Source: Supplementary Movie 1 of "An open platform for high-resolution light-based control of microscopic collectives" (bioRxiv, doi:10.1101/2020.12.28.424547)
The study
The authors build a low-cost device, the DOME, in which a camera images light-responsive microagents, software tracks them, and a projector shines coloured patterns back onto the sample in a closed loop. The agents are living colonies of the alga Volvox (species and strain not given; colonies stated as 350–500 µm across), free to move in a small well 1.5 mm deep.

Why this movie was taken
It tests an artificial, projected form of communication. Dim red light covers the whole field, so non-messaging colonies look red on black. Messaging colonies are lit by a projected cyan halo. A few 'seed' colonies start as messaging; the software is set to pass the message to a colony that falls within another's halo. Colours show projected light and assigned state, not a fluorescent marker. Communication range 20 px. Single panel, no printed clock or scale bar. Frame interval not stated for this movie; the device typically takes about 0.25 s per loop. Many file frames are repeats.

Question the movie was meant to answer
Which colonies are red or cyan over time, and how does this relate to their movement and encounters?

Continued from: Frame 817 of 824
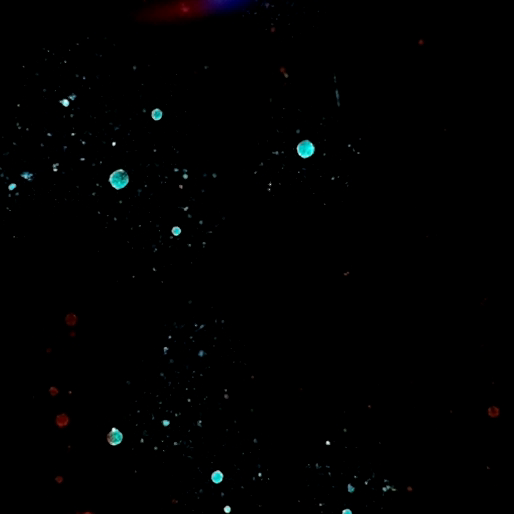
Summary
Volvox colonies provide the movement, probably through flagellar beating on their outer cells, while the software provides the message as a travelling halo. The file opens with one lit colony in view among about seven dim ones. At frame 341 at least four colonies are lit and most others dim. By 401 colonies swimming into halos light up, and by 461 they carry the message apart. The clearest early relay is the large colony at 521, lit and swimming clear in its own halo; the first upper-right recruit (553) and a small colony (693) do likewise. Other encounters fail: one follower goes dim after leaving its neighbours (553) and is missed again after grazing a halo's edge (579). Messengers also lose their state when halos shift onto debris (579, 613, 713).

From 743 to 783, a dim colony and then a second brake as they are lit. Both later resume swimming under continuous light, the first clearly in its own halo. A large third colony does the same by 817. From about 401 lit colonies usually outnumber dim ones in view, about seven to ten against two to four among those tracked, but some of that light is borrowed. Dim colonies remain throughout, partly because swimmers enter and leave, so the message never becomes universal.

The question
The movie largely answers this. The message spreads from one visible lit colony to most of those in view, and new messengers arise where swimming brings a dim colony into a halo (401, 521, 693, 757–783). Contact is neither required nor sufficient: dim colonies that meet one another stay dim (553). Colonies far from halos stay dim, and brief or edge encounters often fail (579, 783). Lasting transfer is convincing only once a colony carries its halo clear of neighbours and debris. Borrowed light, debris-held halos and tracking losses obscure many cases. State alone does not set steady speed, since lit and dim colonies often swim equally fast (693, 713, 749), but becoming lit changes speed sharply for a while. Whether other seeds lay outside the view, and true speeds, cannot be recovered.

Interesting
First, colonies brake when newly lit and then recover under continuous light. In all 18 clean dim-to-lit transitions found across the file, colonies slowed; typically they fell to about 35–40% of their earlier pace and, where they stayed lit long enough, regained it in about 40 file frames, roughly 5 s if each distinct frame is one 0.25 s loop. Already-lit colonies coming within another's range typically did not slow (16 cases), nor did dim colonies approaching one another (17), so crowding is an unlikely cause. Colonies leaving the light soon after being lit speed up, while long-lit ones typically do not (579, 713, 817). In the paper's motion-control movie, pulsed colonies slow by about a quarter and unpulsed ones do not. V. rousseletii behaves alike: 35–45% of its speed within a second of light, recovery in 3–4 s, with transient flagellar reversal (PMC2920248). I am confident that light is the trigger; the flagellar mechanism is not visible here. Braking may also prolong time in the halo and so favour transfer. Test it with uniform and half-field light steps on isolated colonies, using intensity-matched red controls and flagellar imaging.

Second, individuals differ. The large carrier swam briskly while lit (659), whereas the upper-right messenger stayed slow when lit (553–569) but had been just as slow while dim, so light is not the reason. Age, reproductive stage or swimming depth could explain this. The difference is clear, its cause uncertain. Repeat light steps on staged colonies of known light history.

Third, some colonies slow before any halo reaches them (461, 521, 659). They may be swimming vertically or turning, or sense stray light beyond the visible halo. I have low confidence in the cause. Track them in three dimensions under constant red light, with the well upright and on its side.

